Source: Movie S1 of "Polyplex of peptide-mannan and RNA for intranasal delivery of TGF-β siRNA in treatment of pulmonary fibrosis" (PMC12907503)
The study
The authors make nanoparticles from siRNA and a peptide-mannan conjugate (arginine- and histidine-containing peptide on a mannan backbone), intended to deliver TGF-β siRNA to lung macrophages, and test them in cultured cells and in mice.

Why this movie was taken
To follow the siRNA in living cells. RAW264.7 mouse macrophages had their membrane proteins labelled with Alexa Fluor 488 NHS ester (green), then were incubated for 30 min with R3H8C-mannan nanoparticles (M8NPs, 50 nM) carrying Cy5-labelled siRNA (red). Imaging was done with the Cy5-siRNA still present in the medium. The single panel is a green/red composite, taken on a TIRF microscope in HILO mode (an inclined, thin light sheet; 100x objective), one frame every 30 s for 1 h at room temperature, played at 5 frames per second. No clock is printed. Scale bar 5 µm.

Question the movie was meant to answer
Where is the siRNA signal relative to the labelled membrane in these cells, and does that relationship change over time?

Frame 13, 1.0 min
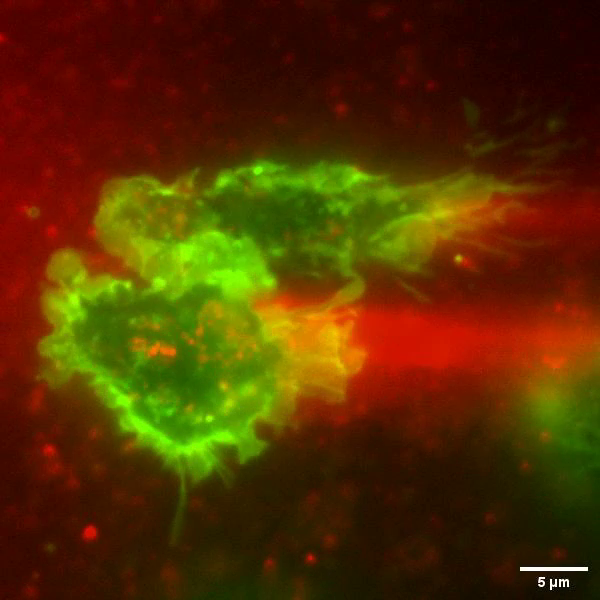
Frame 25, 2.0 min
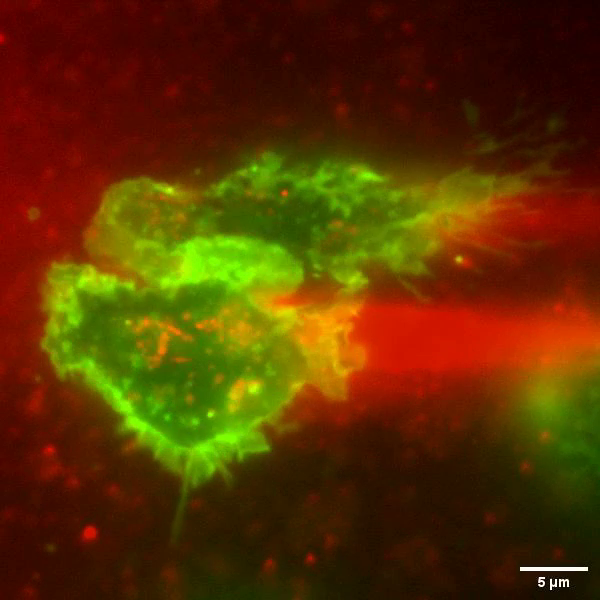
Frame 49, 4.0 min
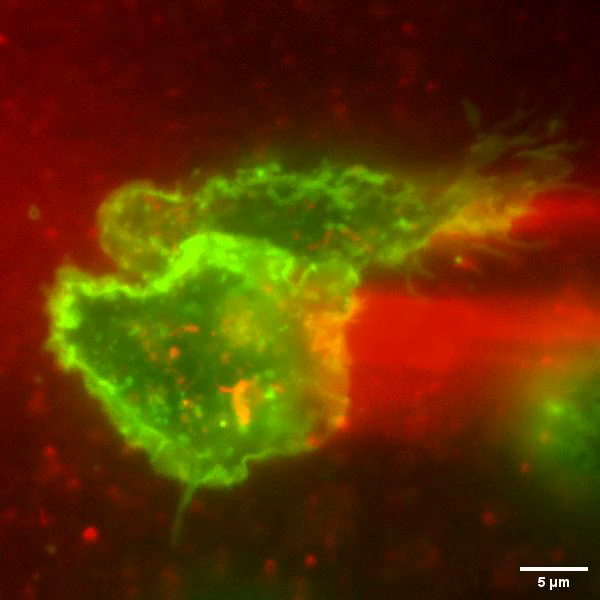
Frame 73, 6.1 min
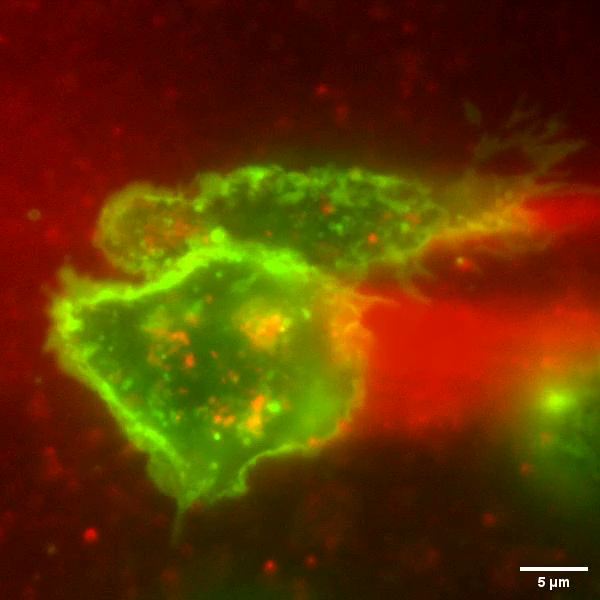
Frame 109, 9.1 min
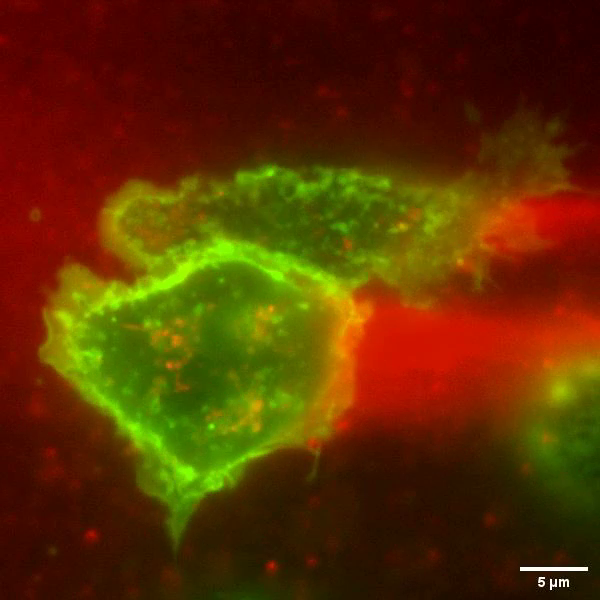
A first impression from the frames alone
Worm-like, label-poor Cy5 structures have mitochondrion-like shapes, so some Cy5 might mark mitochondria rather than siRNA in endosomes. Frames: Cy5 forms short worms and branched chains (1.0-2.0 min). An isolated rod roughly 1-1.5 µm long (11.9-17.4 min) turns and bends, and thin branched lines appear low in the cell around 39-41 min. Most carry little surface label. Established knowledge: small cyanine-bearing breakdown products of labelled nucleic acids can accumulate in mitochondria, and Cy5 reports the dye, not intact siRNA. Inference: some elongated signal may be dye released by degradation and taken up by mitochondria. If so, label-poor Cy5 would imply loss of intact siRNA rather than sorting or productive escape. Endosomal tubules or rows of vesicles remain the simpler reading.

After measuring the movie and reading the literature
Worm-shaped siRNA dye spots, identity untested
In one movie of macrophages, dye-labelled siRNA briefly forms small rods with little surface label; tubes of the cell's uptake system are the likelier explanation, but no organelle marker was used, so dye that has strayed into mitochondria cannot be excluded.

The claim that decides this finding, which organelle holds the worm-shaped Cy5, cannot be tested: the movie has no endosomal, mitochondrial or siRNA-integrity marker. Two indirect tests of my own preferred answer also failed to support it.

What is seen: in the rounder macrophage a bright Cy5 rod, about 1.3 µm long, is present in 12 consecutive images from 11.5 to 17 min and changes shape. Most particles outside the cell are round (7 of 9), so optics do not make the rod. It is poor in surface label: green contrast is within chance in 10 of 10 images measured, while the neighbouring compartment is usually clearly labelled. That poverty is not general in this cell: 18 of 63 elongated detections are label-poor, half of them this rod, and pooled Cy5 is enriched on green in 12 of 12 images. In the upper cell, however, 8 of 9 are label-poor. Elongated objects number one or two per image and nearly vanish after 20 min. The 39-41 min 'branched lines' could be vesicle rows.

Against an endosomal origin: the rod joins a green-positive spot without a clear dip in only 1 of 12 images, and label-poor elongated objects are not measurably closer to labelled Cy5 than random points (1.8 against 2.5 µm; 31% of random points closer). For it: the source's Fig. 3 shows two label-poor Cy5 protrusions joined to the labelled compartment and later apart, in the same part of this cell, and endosomal tubules that pinch off are established elsewhere. I keep endosomal tubules or elongated vesicles at about 65%, aggregates at 12%.

Mitochondria stand at about 15%. Size, shape and low label fit; so few rods is the main argument against, since potential-driven dyes label most mitochondria. Falling Cy5 cannot be separated from bleaching and cell rounding. The worry is legitimate: Cy5-siRNA on a cationic carrier was found on mitochondria after 24 h in leukaemia cells, and the source text, in the passages found, tests neither mitochondria nor siRNA integrity inside cells. Equally, lack of green does not show escape: a thin tubule may carry too little label, and free siRNA should not hold a rod shape (inference).

Scope: two cells, one movie, 30 s sampling, compressed composite. Label-poor Cy5 tubules are already shown in the source; the mitochondrial idea is known in another cell type. A mitochondrial marker with endosomal markers and a dual-dye siRNA would decide. Nothing new is demonstrated.

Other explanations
(1) Cy5 fragments or Cy5-siRNA in mitochondria: about 15%. FOR: size and shape fit; rod and upper-cell objects label-poor; weak link to the labelled compartment; Cy5-siRNA was found on mitochondria in leukaemia cells at 24 h. AGAINST: only 1-2 elongated objects per image and Cy5 on at most 12% of the interior, whereas potential-driven dyes label most mitochondria (established knowledge; the thin HILO plane weakens this); structured Cy5 falls from 49,224 at 4 min to 3,322 at 25 min, though bleaching, focus and cell rounding are uncontrolled.
(2) Free cytosolic siRNA, the authors' reading of the protrusions: about 5%. FOR: little green. AGAINST: a free short duplex should disperse within seconds (inference from established diffusion).
(3) Polyplex aggregate: about 12%. FOR: Cy5 particles are present on the glass and an aggregate needs no membrane label. AGAINST: 7 of 9 outside particles are round; the rod bends.
(4) Lag, bleed or compression: about 3%. Green-Cy5 correlation peaks at zero lag in 12 of 12 images; bleed cannot create green-poor objects. Compression squares outlines.

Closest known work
Nearest to the behaviour: PMC12907503 Fig. 3 itself (opened). Nearest to the mitochondrial idea: PMC13486756 (opened): Cy5-siRNA on antibody-protamine carriers co-localised with mitochondria, little with lysosomes, at 24 h in 697 B-ALL cells. Same: cationic carrier, Cy5-siRNA. Different: cell, carrier, time (24 h against about 0.5-1.5 h), and a mitochondrial marker was used. What would be left as new is only an early occurrence in a macrophage, which this movie does not show.
PMC8666849 (opened): Cy5-mRNA in and emanating from transferrin tubules; fixed HeLa cells and adipocytes, lipid nanoparticles, super-resolution.
PMC3091875 (opened): transferrin tubules pinch off vacuolar EGF endosomes; HeLa, protein cargo, 2 s frames.
PMC8203412 (opened): Rab10 tubules from premacropinosomes in RAW264; different trigger.
PMC9138991 (opened): Cy3-peptide conjugates localise to mitochondria; other dye and cargo.

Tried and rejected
My first continuity claim at 12.5 min used a window that may have caught the rod's own arm; redone with local maxima, 1 of 12 images joins a green-positive spot, so continuity is no longer a main support. Proximity of label-poor objects to labelled Cy5: not different from chance. 'Label-poor is the rule': false in the rounder cell (18 of 63), true of 8 of 9 detections in the upper cell. Shape or width as a test of mitochondria: not diagnostic. Channel lag: correlation peaks at zero lag. Decline of internal Cy5: not decisive. 30 s pattern correlation (Cy5 0.24-0.63, green 0.55-0.87): confounded by noise. Macropinosomes: dropped after Fig. 4. Searches for remembered work on labelled-DNA breakdown products in mitochondria did not find it, so it is not cited.

